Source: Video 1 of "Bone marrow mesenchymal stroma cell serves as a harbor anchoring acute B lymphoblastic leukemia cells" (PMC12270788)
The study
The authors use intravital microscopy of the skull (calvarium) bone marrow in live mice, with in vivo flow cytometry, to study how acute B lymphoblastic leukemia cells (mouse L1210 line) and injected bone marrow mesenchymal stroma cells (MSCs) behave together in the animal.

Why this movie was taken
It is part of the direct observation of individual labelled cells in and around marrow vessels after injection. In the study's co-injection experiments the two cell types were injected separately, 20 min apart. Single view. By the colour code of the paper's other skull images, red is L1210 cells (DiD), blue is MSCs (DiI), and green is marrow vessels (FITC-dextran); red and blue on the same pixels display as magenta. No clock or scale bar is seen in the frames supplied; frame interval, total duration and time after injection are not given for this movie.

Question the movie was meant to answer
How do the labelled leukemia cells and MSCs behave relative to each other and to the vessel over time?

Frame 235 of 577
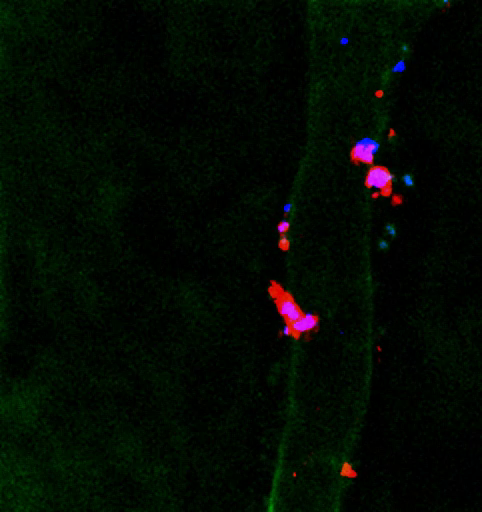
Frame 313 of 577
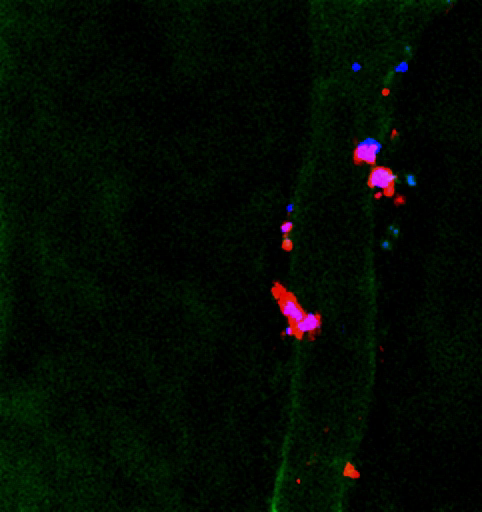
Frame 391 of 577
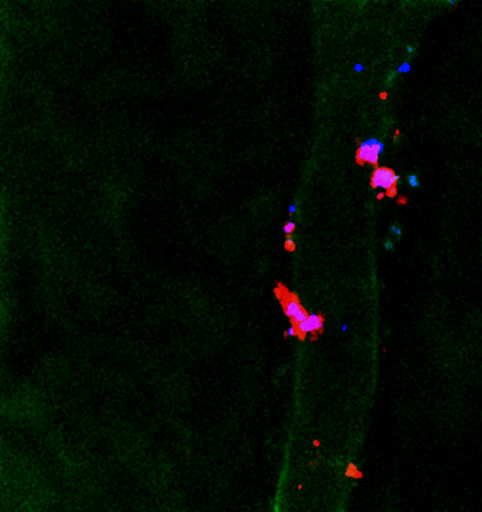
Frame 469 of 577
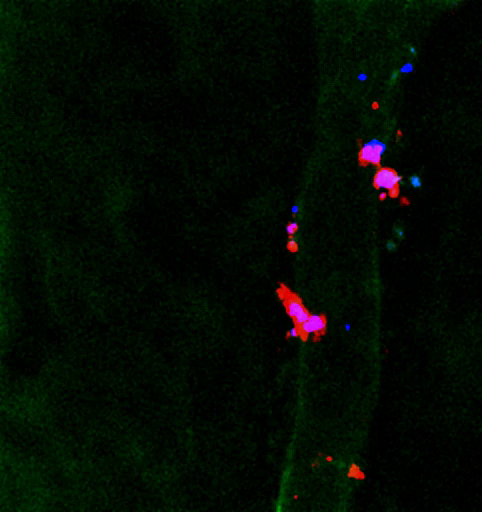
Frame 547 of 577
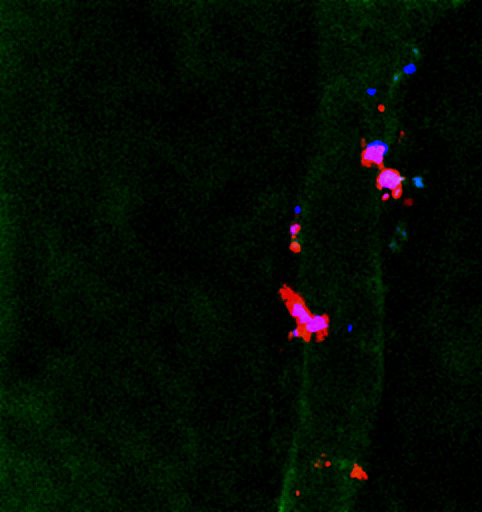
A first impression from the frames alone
A faint FITC strand reaches into the lumen from the fixed wall body, and the creeping DiD specks slow and collect beside it. Seen: a thin, faint FITC line runs from the fixed triangular body into the lumen. It is hard to see early and clearer in many later frames (about 264-280, 313, 428-469). A faint, stationary DiD patch lies along it by about frame 445. The far-travelling DiD speck, which moved roughly a vessel width between frames 17 and 297, makes only a small fraction of that lengthwise progress after frame 445, once it is beside this line. Inference: the strand may be a process of a dextran-loaded phagocyte, an endothelial fold, pillar or branch mouth at the vessel floor, or a fibrin or DNA strand that catches debris. The notes described the speck slowing but gave no structure that could stop it.

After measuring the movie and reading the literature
A fixed structure, probably revealed by focus drift
A faint green structure crosses part of a skull marrow vessel from the first frame and probably seems to grow because the focus drifts; one red speck stalls beside it for an unusually long time, but one arrival cannot show that the structure stopped it.

What this single-plane movie cannot test comes first: there is no z-stack to prove focus drift, no marker to name the structure, and only one witnessed speck arrival.

Seen: a green band runs from near the fixed wall body into the lumen. It exceeds matched rows of the same vessel in the first nine images (z 5.4) and the last nine (z 9.7), so it is there from the start. In averages it looks like two rounded bodies with a weak bridge, the inner one carrying red spots. Those spots are detectable from about frames 86-110 and brighten well before the creeping speck arrives, so that speck did not make them.

Inferred: the apparent growth is mainly focus drift. Fourteen of 20 stationary peaks outside the wall fade and two brighten; the outline narrows from about 71 to 60 px at row 415 and lumen haze rises, while tissue green holds steady. Against this, the only three stationary inside peaks that brighten belong to the structure itself, wall peaks are mixed (4 rise, 7 fall, 17 flat), and mid-vessel rows hardly narrow. True growth or dye uptake is therefore not excluded.

Seen: the red speck stalls at the band for its last 19 images, at 0.32 px per image against about 2.5-3.2 when moving. It had stalled as fully, but for only 6-7 images, at two places upstream. Fifteen of 18 stalls on four tracks lie away from the band, so stop-go creeping is general among these four. But both specks found in the band's rows had their longest rest there, and shuffling the lower speck's steps reaches so long a stall in only 2.7% of runs, a test that is biased towards significance. The second speck was there at frame 1, off the band's faint end. A sticky site remains possible, about 35-40%.

The creeping resembles published monocyte crawling, and carriage of infused-MSC debris by host myeloid cells is known in calvarium; that carriers are present here is untested.

The paper's text, Fig. 1 and supplementary legends do not mention the structure. The Fig. S2 images could not be opened. Its legend names CD31-FITC as the vessel label, which suits the rim-bright, dim lumen here better than dextran. Scans of the other two movies found no such band, though a faint one would be missed.

Verdict: a real fixed structure of unknown identity; its emergence is probably a focus artefact, the patch was not left by the speck, and trapping rests on one arrival.

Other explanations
1. Local sticky site. For: 2 of 2 specks in these rows rest longest there; shuffle P 0.027. Against: equally slow, shorter stalls at rows 405 and 437; another speck rests 21 steps far away; one witnessed arrival. ~35-40%.
2. Structure truly grows, or gathers dye or red debris from unseen sources. For: the brightening inside peaks are all its own (3 of 3). Against: 14 of 20 outside peaks fade, outline narrows at several rows, positions fixed within about 1 px. ~15% as main cause.
3. True local vessel constriction. For: narrowing is uneven along the vessel. Against: does not by itself predict fading outside bodies. ~5%.
4. Fibrin or DNA strand. For: linear look in single frames. Against: rounded bodies in averages; neither FITC label named by the paper marks fibrin or DNA. ~5%.
5. Identity (undetermined, inference only): adherent or perivascular green-positive cells ~45%; endothelial fold, pillar or branch mouth ~45%; platelet or other aggregate ~10%.
6. Noise or compression: rejected, z 5.4-9.7.

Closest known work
Nearest opened: PMC3625565 (passages): calvarium two-photon imaging of infused dye-labelled human MSCs; dying cells fragment and host LysM+ cells take up pieces, one carried into a vessel. Same: injected labelled cells, mouse skull marrow, small moving dye pieces. Differs: carriers labelled, no leukemia cells, no fixed cross-lumen structure.
PMC8485030 (passages opened): patrolling monocytes crawl in slow short tracks joined by fast steps. Same: stop-go wall movement. Differs: no carrier is labelled here.
PMC7187339 (passages opened): small axial movement can mislead apparent displacement in intravital imaging. Same kind of artefact, different data.
Abstracts only: PMC3898614 (monocytes scavenging microparticles); PMC10706262 (zebrafish transluminal pillars).
Left as new: one unidentified fixed structure with one long speck stall beside it, not an established finding.

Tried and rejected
Automatic track of the lower speck lost it at about frames 413-421 where it nears the static patch; a check peaks were linked by hand. The speck was not tracked before frame 110 and dims at 125-250, so it may be more than one object. Wall-width peaks jump at rows 90, 290 and 490; those rows are not used. Corrected since the first version: two bodies wrongly called inside the vessel, and the claim that the stall is ordinary in length. Searches for tumour-cell fragments carried by host cells gave no closer match. Frame interval and pixel size are unknown; speeds are px per distinct image.

